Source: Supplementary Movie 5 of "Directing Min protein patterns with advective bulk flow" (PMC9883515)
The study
The authors combine simulations and cell-free experiments to test how flow of the solution above a membrane affects surface patterns formed by the E. coli proteins MinD and MinE, at different MinE:MinD (E:D) ratios.

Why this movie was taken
It tests a MinE mutant, L3E/I24N, that cannot switch into its latent, non-reactive state. Purified proteins (1 µM MinD, E:D = 0.05) with ATP sit over a supported lipid bilayer in a flow channel; there are no cells. MinD-Cy3 is magenta and MinE-Cy5 green. After a title card, the movie shows the pattern without flow, then with bulk flow at 0.15 mm/s (channel average), directed left to right. Recordings under flow are made after at least 15 min at that flow rate. Spinning-disk images, stitched from adjacent fields of view, one frame per 15 s; scale bar 100 µm. A clock is printed at top left (it probably reads min:s; whether it restarts for the flow part is unsure).

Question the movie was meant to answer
Does bulk flow change the arrangement or movement of the pattern made with this mutant, and if so how?

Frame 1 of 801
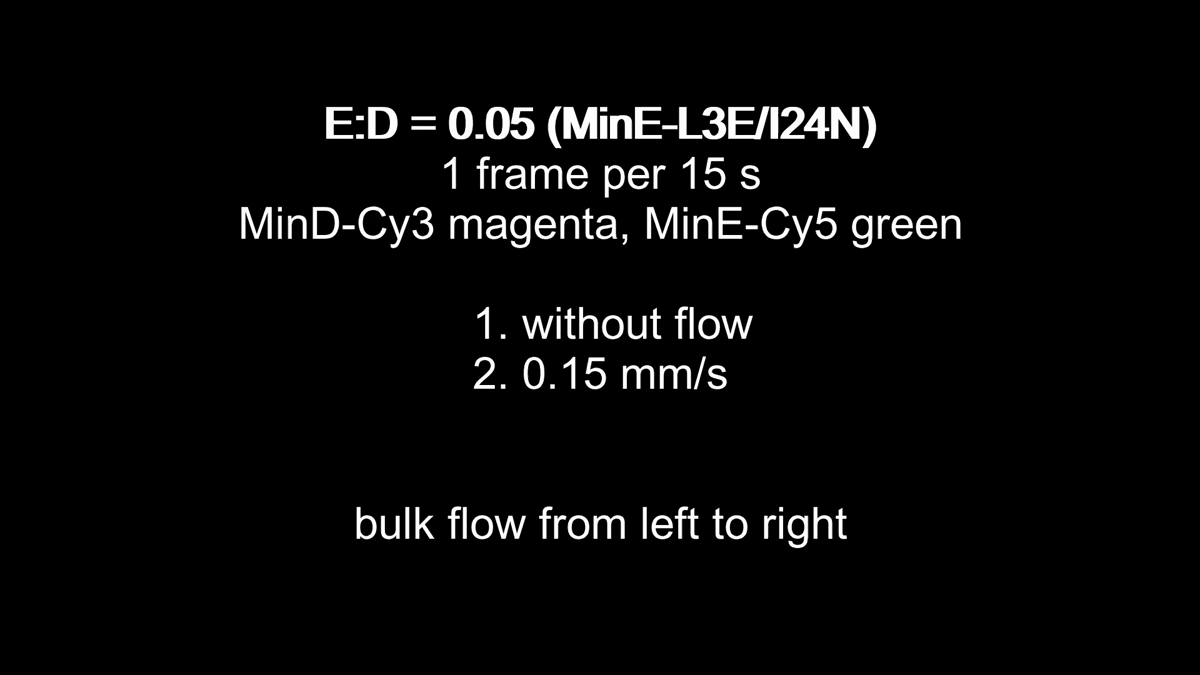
The system is a reaction-diffusion network of two purified E. coli proteins, fuelled by ATP on a supported lipid bilayer. From other work, MinD-ATP dimerises, anchors through an amphipathic helix and recruits more MinD. MinE binds membrane-bound MinD and triggers ATP hydrolysis, releasing MinD into solution, where it must exchange ADP for ATP before rebinding. This cycle can organise the proteins into waves or stationary domains. In E. coli, the same proteins oscillate pole to pole and help place division at mid-cell.

Wild-type MinE also switches between a latent form, with its MinD-binding segment tucked away, and a reactive form. L3E/I24N removes the latent state, so free MinE should rebind MinD readily. That probably lets a little MinE, nominally 50 nM against 1 µM MinD, do effective work. Because proteins travel through the solution between detachment and reattachment, flow could displace where they rebind and so bias the pattern downstream or upstream. The experiment asks whether it does so when MinE cannot switch.

The system's present state is unknown: this title card shows no membrane or MinD/MinE signal, only the conditions, without flow and then 0.15 mm/s. The first no-flow images must provide the baseline.

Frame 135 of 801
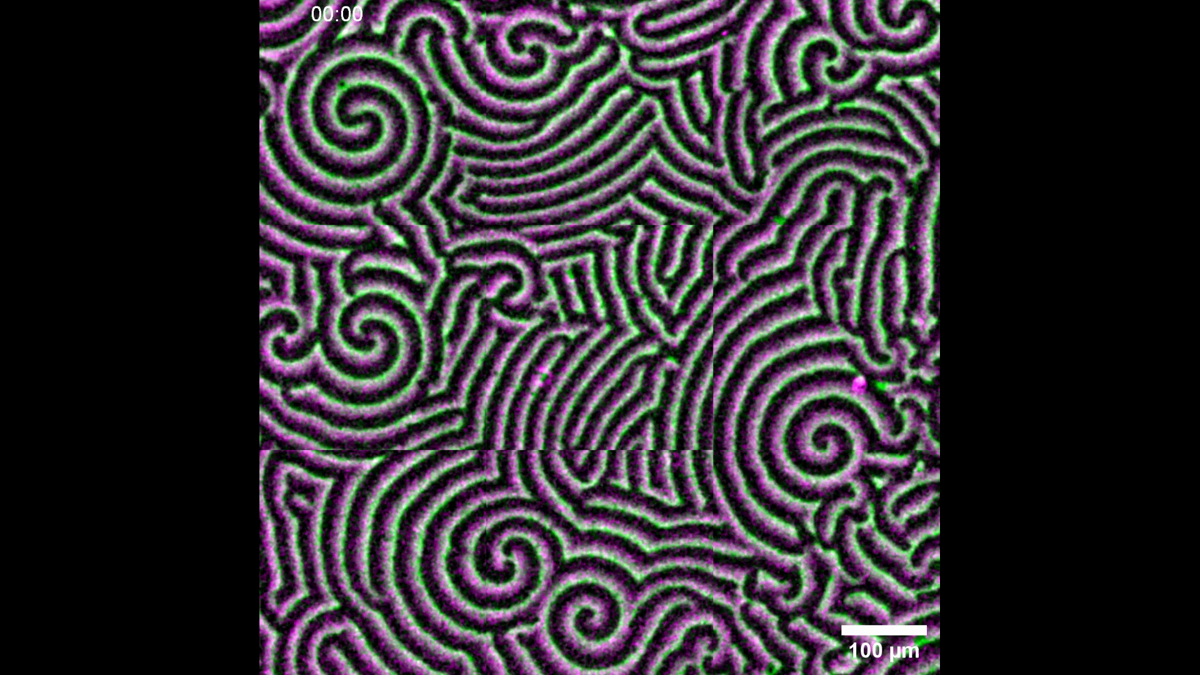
Without flow, MinD and the switch-locked MinE have already organised the membrane at clock 00:00 into spirals and curved or parallel bands, mostly about 25 µm apart and about 31 µm around the large spirals, separated by protein-poor gaps. In most bands MinE is concentrated along one sharp edge, about 2 µm from the MinD peak, while MinD extends more diffusely to the other side. In wild-type Min waves, MinD builds up at the front, and MinE accumulates at the rear, where MinD drops sharply (PMC3854456). The MinE-rich edges are therefore probably the trailing sides. Around the large spirals they face the core, which suggests outward travel, although one time point shows no movement.

Spirals typically form where a wave has a free end that curls around a core. V-shaped kinks between domains are probably where wave trains from different cores collide and extinguish each other, because the membrane just behind each front is depleted. Bands run in all directions, giving a baseline with no obvious common orientation. Straight-line breaks are stitching seams. Latency is evidently not required for patterning at this low E:D ratio, as reported for other MinE variants without the switch (PMC6922632).

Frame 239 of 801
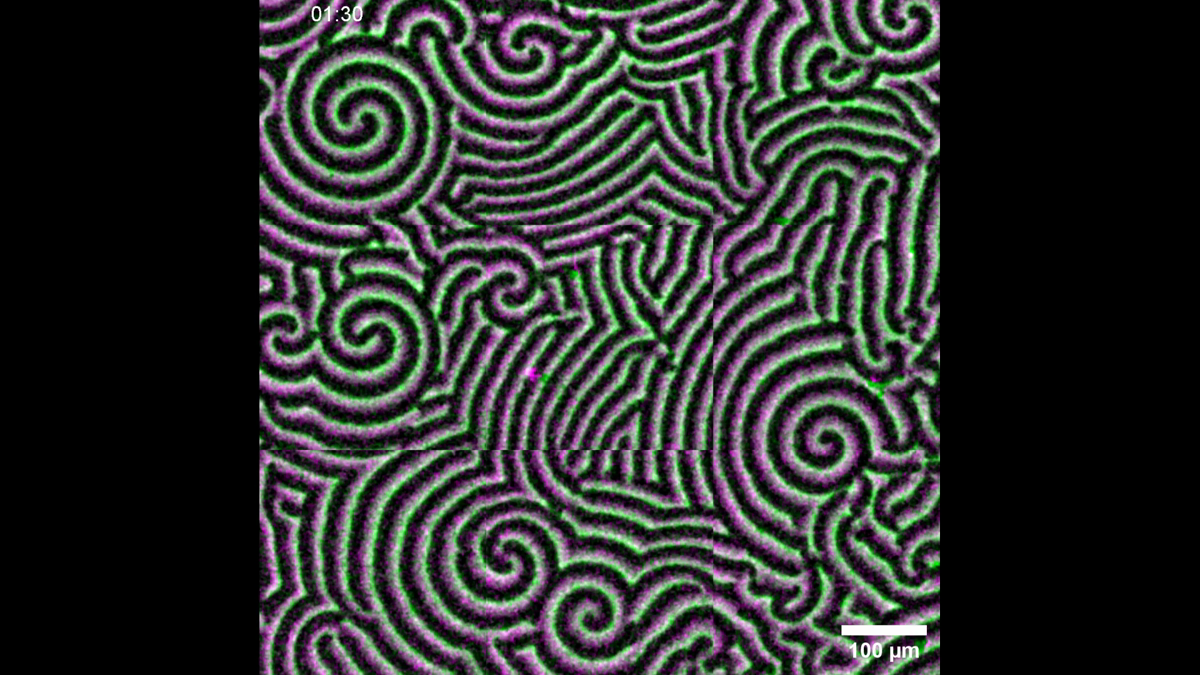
Without flow, MinD and switch-locked MinE turn over in step across the membrane while keeping the large-scale organisation. Every 15 s bands and gaps almost change places, and every 30 s most bands are nearly back where they were, so each patch of membrane probably goes through about one cycle of MinD loading and MinE-driven release per half minute. Over 90 s the large spirals keep nearly fixed cores and the same handedness. Free ends reshape more slowly: the hook in the central region curls more tightly, and a short fragment beside the large right-hand spiral lengthens into a curved band. No common drift appears.

Each step equals about 0.46 of a spacing toward the MinD-rich side, or 0.54 toward the MinE-rich side. If MinE marks the rear, waves leave the spiral cores at roughly 0.8-0.9 µm/s with a period near 32 s. Sampling so close to half a cycle does not by itself exclude inward travel or faster cycles. Spiral cores probably persist because each free end keeps re-exciting recovered membrane around it, while crowded boundaries rearrange as neighbouring waves compete for it. The frame-wide shifts in MinD-to-MinE brightness reverse between time points, so they are not evidence of changing protein ratios.

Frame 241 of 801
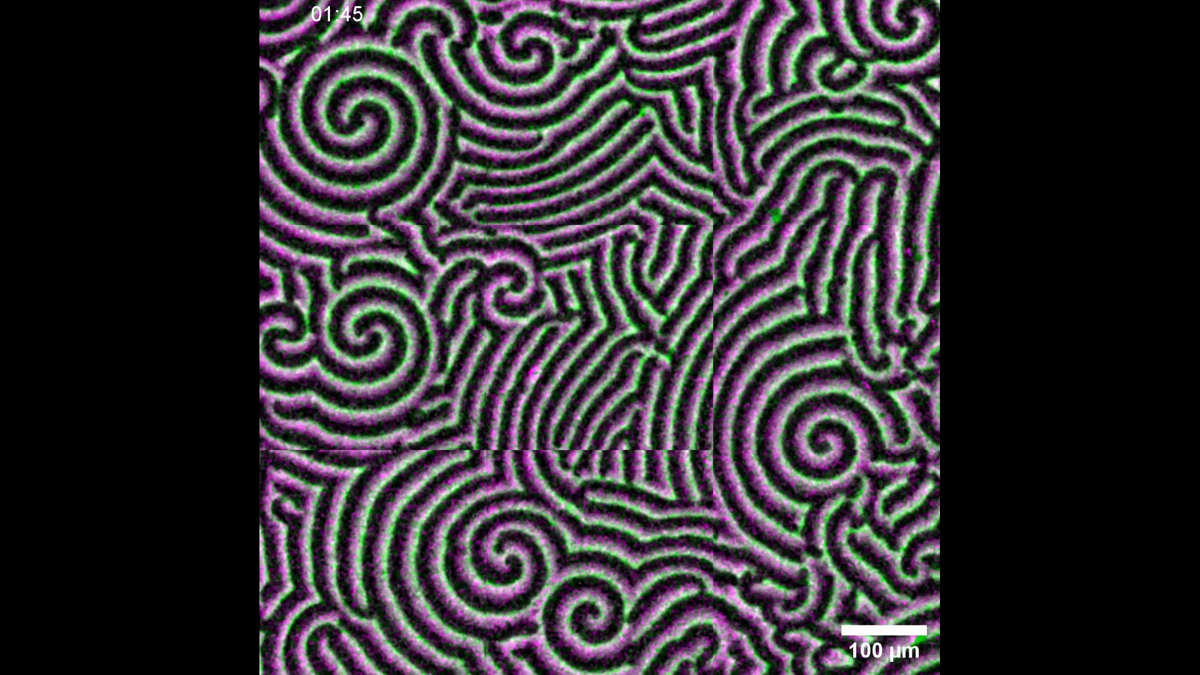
Over this 15 s step without flow, MinD and switch-locked MinE empty most of the banded membrane and refill most of the gaps, so the pattern is almost the negative of the one before. The large spirals keep their cores and handedness while their arms shift by nearly half a turn, the same half-cycle change seen earlier. Free ends and crowded boundaries also change connection. Near the upper right, a small curled band closes into a compact loop. Below the large right-hand spiral, a hooked band now looks divided into a short segment and a separate arc, and neighbouring ends also reconnect.

The exchange has nearly the same phase step everywhere, so the domains share one rhythm, as expected if all of them draw on the same proteins and ATP. At their borders, waves from different cores probably meet membrane that is still depleted of MinD and recovering, and small differences there decide whether bands join or break. The changes share no common direction, as expected without flow. If MinE marks the rear, the arms have moved outward by just under half a spacing, but one half-cycle step cannot prove it.

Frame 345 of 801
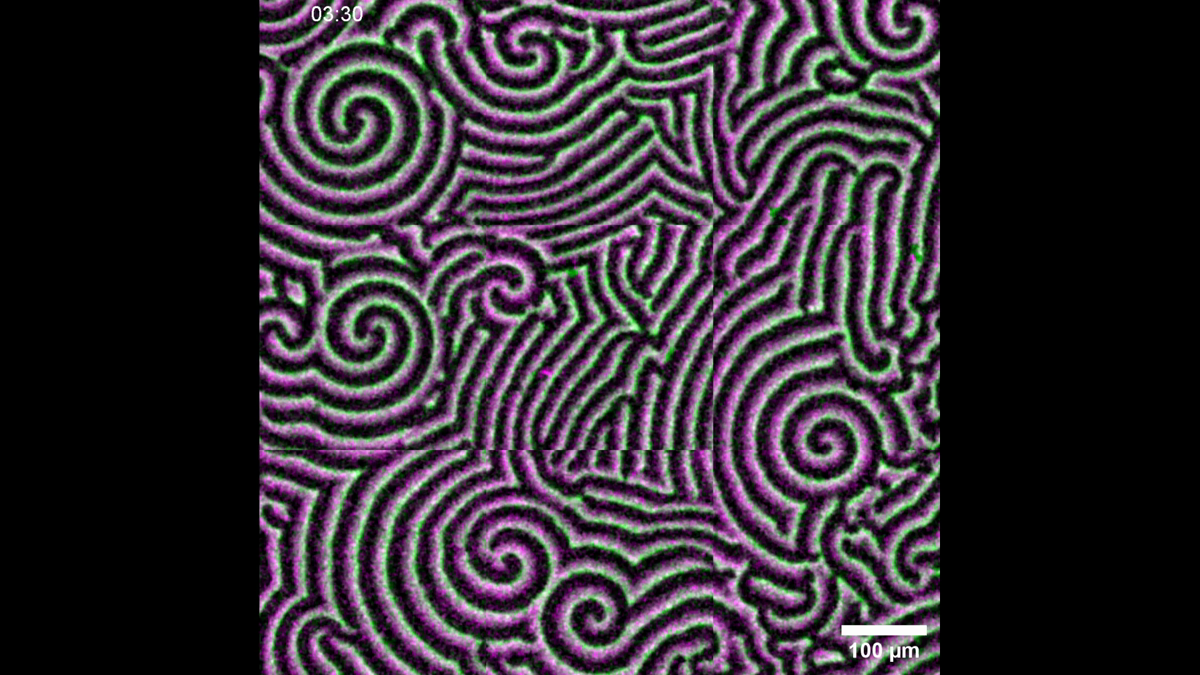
MinD and the switch-locked MinE keep cycling, and the pattern's layout proves durable: through clock 03:30 the large spirals hold their cores and handedness, with similar band spacing and no shared drift. Remodelling is again concentrated where their domains meet. Below the large right-hand spiral, an outer arm joins the neighbouring band at a V-shaped kink by about 02:30 and stays joined, while a curved fragment further out reshapes into an elongated loop. Free ends at the borders of the left-hand spirals also link to adjoining bands.

Persistent kinks fit two wave trains with closely matched rhythms: where they meet, both run into membrane just depleted of MinD, so their boundary barely moves. Where short fragments crowd together, recovery times probably differ and connections keep changing. Repeated remodelling without net reorganisation points to a quasi-steady state fuelled by ATP. This strengthens the no-flow baseline: flow would have to align bands or shift whole domains, since local reconnection occurs anyway. Direction of travel remains unresolved.

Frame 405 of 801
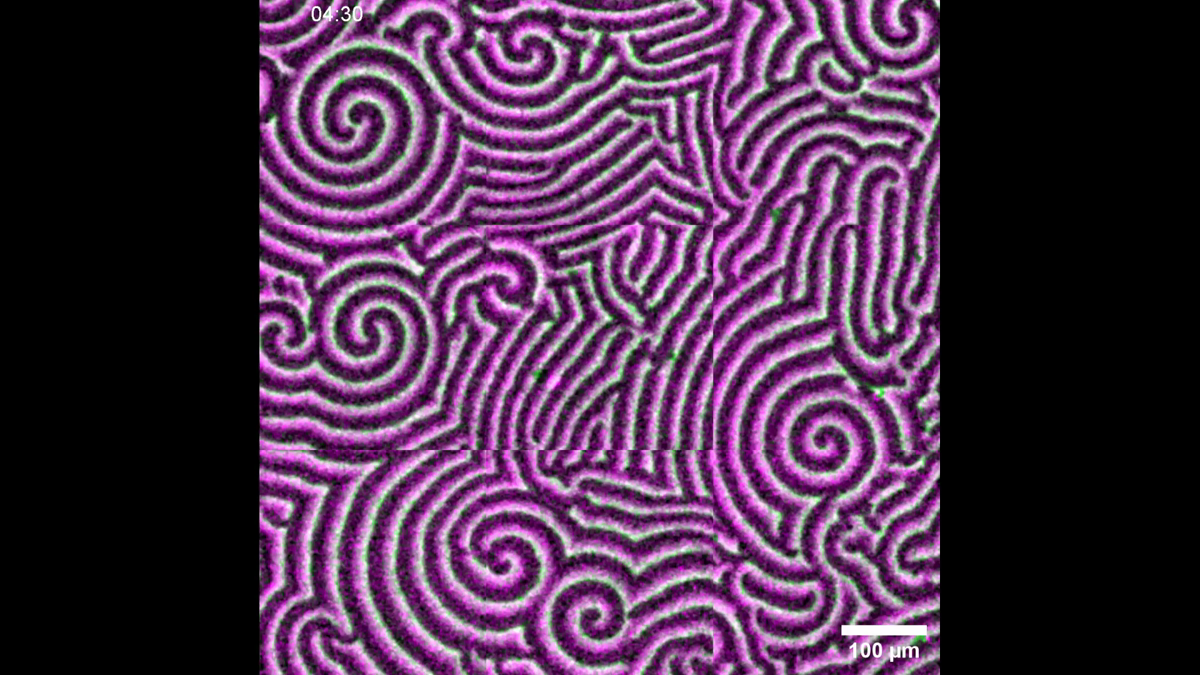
Without flow, MinD and the switch-locked MinE keep the same wave sources through 04:30: the large spirals hold their cores and handedness, and nothing drifts together. Remodelling again stays local. Near the upper right, the compact loop opens into a hook, and the small central spiral loosens its curl. Ring-like closure at a crowded border is therefore reversible.

Along the seam between the left-hand middle spiral and the oblique bands beside it, short protein-rich fragments appear, vanish or merge into kinked bands, then reappear. They are probably remnants of colliding waves, pinched between membrane already cleared of MinD, and renewed as later waves arrive.

Around several large spirals, MinE-rich edges appear to face the core while MinD spreads outward. If MinE marks the rear, these waves travel away from their cores, although the sampling does not show this directly. The frame-wide rise in relative MinD signal also affects the gaps, so I would not read it as MinE loss.

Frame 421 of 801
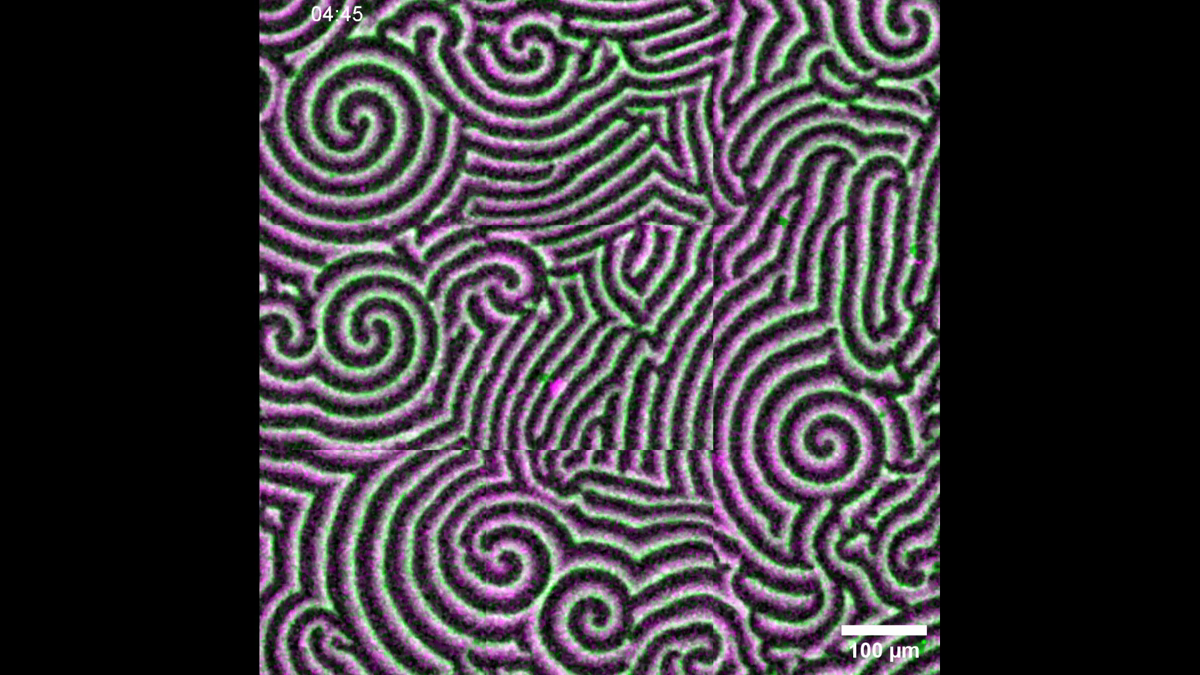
Without flow, MinD and the switch-locked MinE keep cycling around the same spiral cores, with unchanged handedness and no shared drift, and bands and gaps again nearly change places in this 15 s step. At the left edge, in the pocket outside the nested V-shaped kinks, a notched band around a gap gives way to a small protein-rich island. The same pocket showed an island at 04:15 and an enclosed gap at 04:00, so this is probably the two halves of its local cycle rather than a wave fragment dying out.

Along the bisector of those kinks, the tips shift by about half a spacing while the collision line stays put. This fits arms advancing outward from the large lower spiral, though with repeating bands inward motion is not excluded. Near the upper right, the hook keeps changing shape.

MinE signal is again relatively stronger everywhere, so that is not a protein-ratio change. Around every large spiral the MinE-rich edge still faces the core and MinD lies outward. With MinE taken as the rear, this continues to favour waves leaving their cores.

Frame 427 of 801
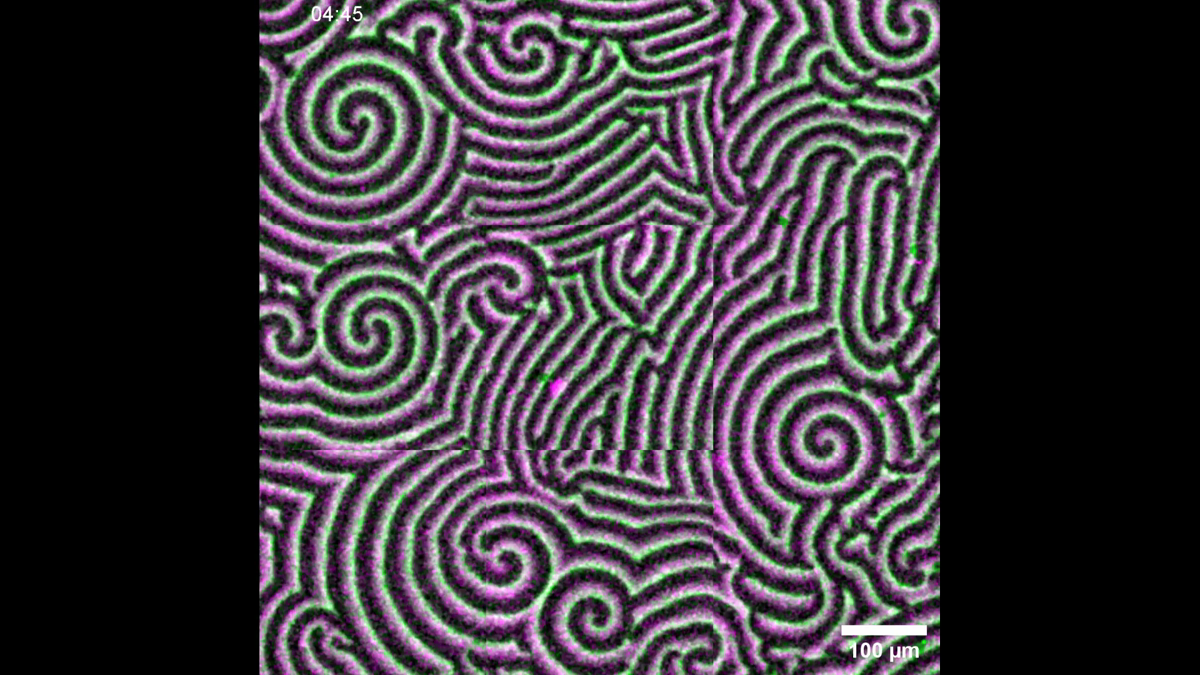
MinD and the switch-locked MinE show no new behaviour here, because this is still the time point at clock 04:45: every spiral core, kink and free end, and the MinE-rich edge of each band, is exactly where it was. The stillness comes from the same recorded image being held on screen, so it does not mean that the attachment and release cycle has paused or that the waves have become stationary. Nor does it add evidence about wave direction or rotation rate, or about which edge of a band is the rear. The no-flow baseline stands as described, with persistent spiral sources and local remodelling where their domains meet.

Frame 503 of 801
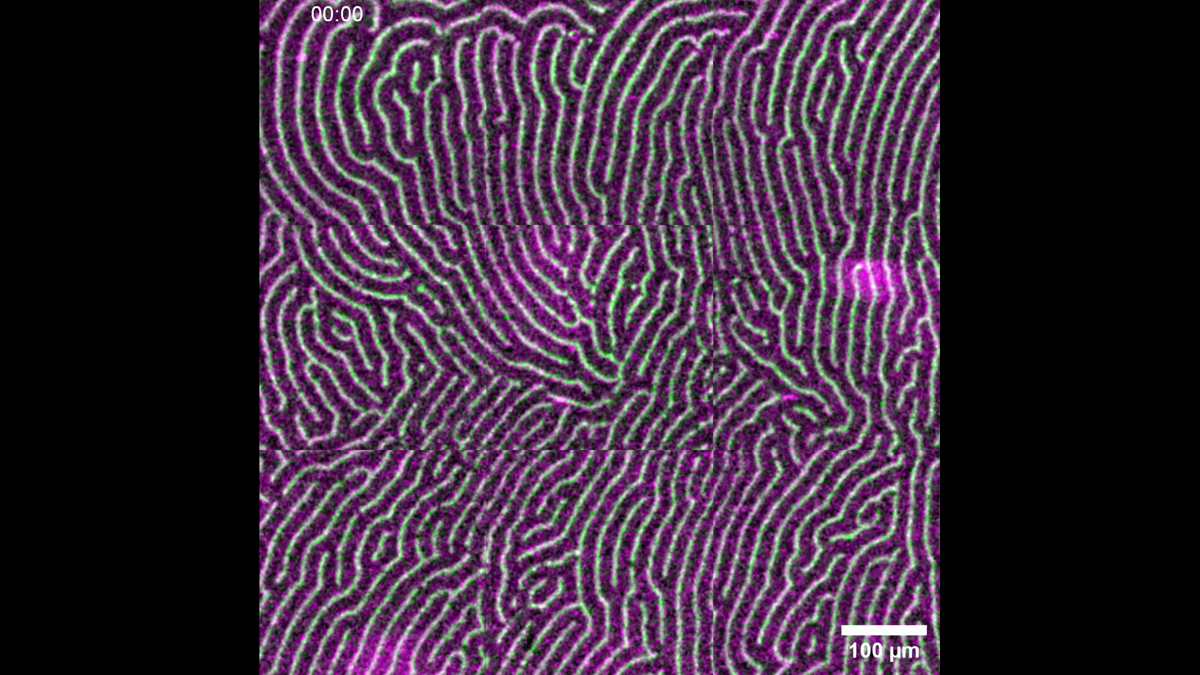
After the switch to the flow recording (clock restarted at 00:00, probably at least 15 min into 0.15 mm/s flow), MinD and the switch-locked MinE still organise the membrane, but differently. The large multi-turn spirals are gone, replaced by thinner bands about 21 µm apart. About two thirds of the banded area now runs within 30° of straight across the flow, against just over a third before, with oblique patches and many free ends and small loops remaining. MinE and MinD overlap more closely, but in almost every band the MinE peak lies about 1 µm downstream of the MinD peak. Without flow these offsets pointed in many directions, so the flow recording shows one shared polarity.

Flow probably carries detached MinD and MinE downstream before they rebind, while membrane-bound protein stays largely in place. That unequal transport would bias where membrane is recruited next and make waves of one direction displace spiral sources. If MinE still marks the rear, the shared direction would be upstream, but a single time point cannot show travel. The narrower bands suggest altered bulk exchange, though time or protein loss could contribute, and the transition itself was not recorded. The stronger MinD haze between bands may partly reflect contrast scaling.

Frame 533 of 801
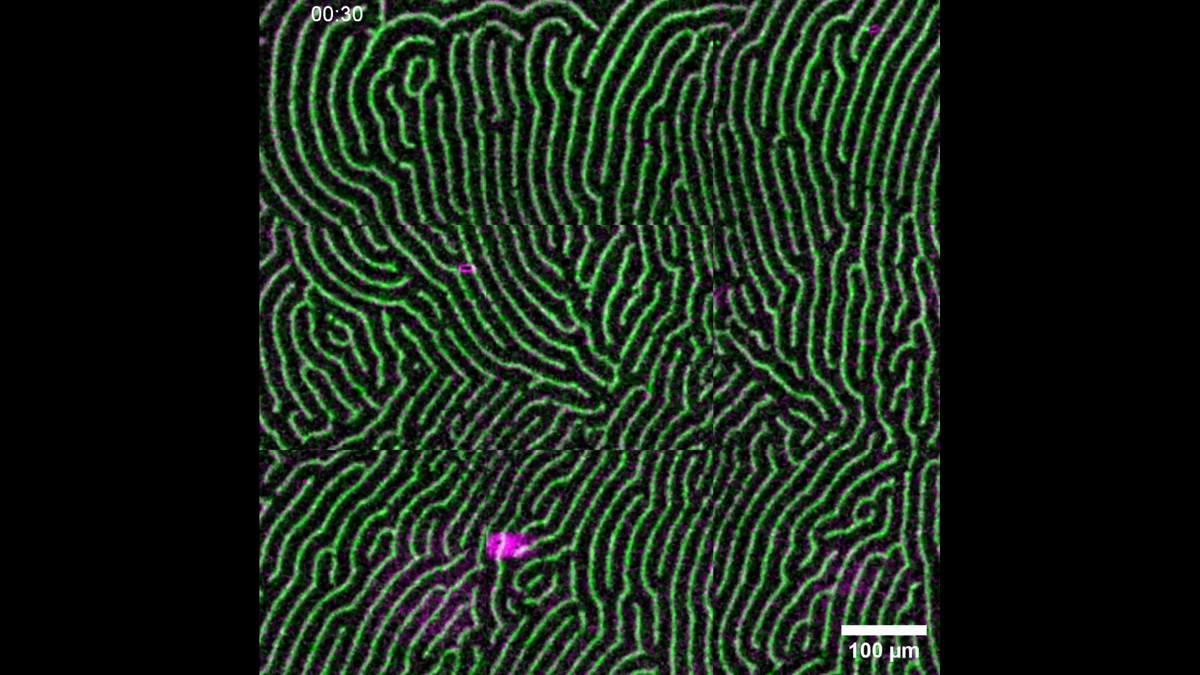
Under flow, MinD and the switch-locked MinE keep cycling, and every band takes nearly the same step. In each 15 s interval the pattern advances by about 0.35 of a spacing downstream or, because bands repeat, 0.65 of a spacing upstream. After two steps the bands lie about 0.3 of a spacing, some 6-7 µm, upstream of where they began, so the pattern has not completed a cycle. Loops, kinks and free ends remain recognisable in the same places. Inside the nested bands at middle left, a small ring gives way to a dot within a larger loop, then a partial ring returns, and a small loop at lower right does much the same.

The shared step means flow has given the waves a common direction, unlike the outward-pointing spirals. Downstream travel would be about 0.5 µm/s with a 43 s cycle; upstream travel would be about 0.9 µm/s with a 23 s cycle, and faster cycles are not excluded. MinE still lies on the downstream side of the bands, which favours upstream travel if it marks the rear. The frame-wide loss of MinD haze within 15 s supports contrast scaling rather than protein exchange.

